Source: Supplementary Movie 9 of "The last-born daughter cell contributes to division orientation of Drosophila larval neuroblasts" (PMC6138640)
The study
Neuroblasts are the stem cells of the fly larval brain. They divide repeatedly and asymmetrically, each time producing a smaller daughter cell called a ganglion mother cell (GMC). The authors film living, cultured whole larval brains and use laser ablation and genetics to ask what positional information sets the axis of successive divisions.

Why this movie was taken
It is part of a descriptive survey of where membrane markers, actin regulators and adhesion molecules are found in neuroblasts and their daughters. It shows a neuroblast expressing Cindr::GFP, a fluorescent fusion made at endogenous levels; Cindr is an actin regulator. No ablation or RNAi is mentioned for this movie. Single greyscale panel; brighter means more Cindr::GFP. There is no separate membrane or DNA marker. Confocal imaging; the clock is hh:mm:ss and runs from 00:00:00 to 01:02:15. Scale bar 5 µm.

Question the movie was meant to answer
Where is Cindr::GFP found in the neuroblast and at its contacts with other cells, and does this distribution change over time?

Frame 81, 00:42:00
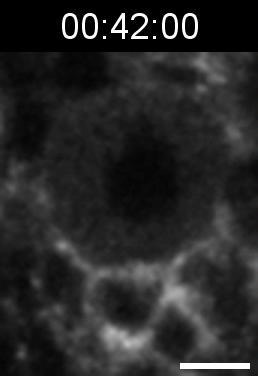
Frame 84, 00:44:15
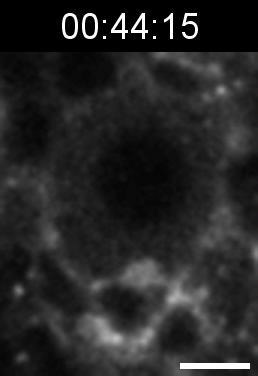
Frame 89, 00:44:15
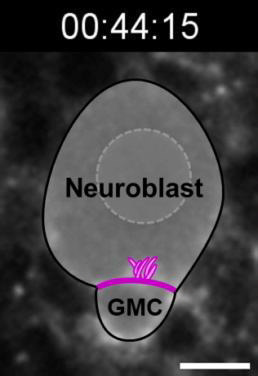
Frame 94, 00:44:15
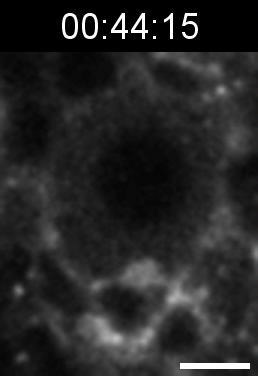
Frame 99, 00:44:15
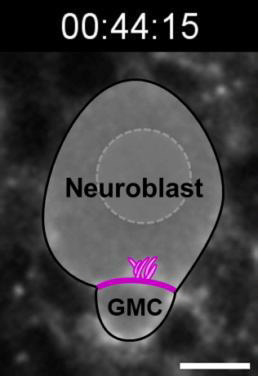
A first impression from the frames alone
A broad new sister contact gathers its Cindr within about 2 minutes into one knob that straddles the interface. Seen: a small spot fills the closing gap at 39:45 and Cindr spans the contact by 42:00. By 42:45-43:30 it gathers into one off-centre knob that projects mainly into the neuroblast but also dips toward the GMC (43:30, 45:00), leaving the rest a thin line. Inference: this rapid, single-site condensation suggests a nucleating structure, such as the midbody or ring remnant, on which the inward membrane folds are built. The knob would then be a spatial memory of the closure point. The midbody link is not traced, because the closing spot merges with other signal.

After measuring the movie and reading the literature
Cindr bundles into one knob after division
In the one division filmed, the actin regulator Cindr goes from lining the whole new contact between a fly neural stem cell and its daughter to sitting mostly in one tuft poking into the stem cell about three minutes after the cells close off, matching membrane tubules the source paper already describes.

Untested first: this movie has no midbody or membrane marker, shows one closure, and nobody here removed the midbody at closure. The reader's idea that the remnant nucleates the knob therefore cannot be decided from it, and my attempt to follow the closing spot into the knob failed in frames 79-80.

When a larval neuroblast divides, the furrow closes and leaves a flat contact between stem cell and GMC. In this one division Cindr does gather from a broad line into one knob. The best quarter of the contact holds 34-36% of its Cindr in frames 78-80, 41% in frame 81 and 53% in frame 82, and jittered endpoints do not remove the jump. The flanks dim by about half while the knob stays as bright. Most change falls in one 45-second step, about three minutes after closure. There is no saturation and the only repeated images are the annotated pause. 'Straddling' is weak: the daughter-side dip is 0.2-0.35 um, near the optical limit, and only stem-cell-side signal rises.

The knob lies near the spot in the closing gap, within about half a micron, but chance would do that about one time in four (my estimate).

The source paper already has the structure. It reports tubules forming around the Septin2-labelled midbody within five minutes of closure, carrying Cindr; its Rap1 series goes from band to tuft and its schematic stands the tuft on the midbody. It proposes that the midbody organises the tubules, and a referee read it the same way.

Membrane markers repeat the tuft by eye at 4 of 4 scorable closures in two movies. Against this, my concentration measure did not rise in Movie 8, where the bush fills the contact, and two opened movies could not be scored. Both divisions of the cindr RNAi cell still made a single knob, so Cindr is probably not strictly needed, though residual protein is possible.

The midbody is probably not the lasting memory: when it is internalised, tubules remain and the axis is unchanged (Supplementary Fig. 3, p=0.47). That happens later in the cycle, so it does not test a role at closure.

Nearest other paper opened, PMC10331462, shows actin protrusions at the furrow after cytokinesis. What is left as new is a Cindr curve from one closure, roughly flat in total from frame 79 to 83. One plane cannot separate sweeping from fading plus new growth. The finding is a correct rereading of a structure, and a hypothesis, already in print.

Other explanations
1. Ring remnant or midbody itself carrying the Cindr (about 10% as the whole knob). For: gap spot and similar knob position. Against: knob is about 2 um wide and deep and grows, Pav::GFP midbodies are compact puncta.
2. Flank Cindr fading while new Cindr comes with growing tubules, rather than one pool gathering (about 50%; compatible with the best explanation). For: the total later reaches 504-542. Against: total roughly flat in frames 79-83. Needs photoconversion or z-stacks; cannot be run.
3. Rotation or focus change revealing an existing out-of-plane tuft (about 10%). For: single displayed plane, the GMC shifts. Against: flanks and GMC outline remain sharp, mean intensity steady, same order of events in membrane-marker movies.
4. Tuft inherited from the previous cycle (under 3%): no knob on the contact in frames 78-80, and the paper reports tubules vanish in prophase.
5. Duplicate-frame or display artefact (under 2%): a check.

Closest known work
PMC6138640 (source; opened): same structure, timing and midbody idea. Left as new: only a measured Cindr curve from one closure.
PMC10331462 (opened): nearest other paper. Actin-rich (LifeAct, PH-positive) protrusions appear at the neuroblast furrow after cytokinesis and SCAR concentrates there. Differs: no Cindr or single-site condensation in the passages read.
PMC8174105 (opened): neuroblast membrane extensions and extensive progeny contacts, with filopodia from progeny; cites the source. Differs: no midbody-centred tuft in the passages read.
PMC4976216 (abstract only): midbody- and actin-dependent lumen initiation at a new sister contact in epithelial cells; a landmark of the same general kind, different system.
Searches for Cindr in fly cytokinesis returned no paper on it in the open collection; that is not proof none exists.

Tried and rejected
Closure-spot tracking: lost in frames 79-80. Block-shuffle null: knob frames did not clearly exceed it (e.g. 0.58 vs 0.61 in frame 82, 0.57 vs 0.57 in 83, 0.55 vs 0.52 in 110); uninformative because the knob spans about two blocks, so jittered endpoints were used. Concentration measure in Movie 8: no rise, so only the visual sequence is claimed. GMC-side dip: near the resolution limit. Movie 1 and Movie 4: not scorable. Not possible: Cindr with midbody and membrane markers together; midbody ablation at closure.

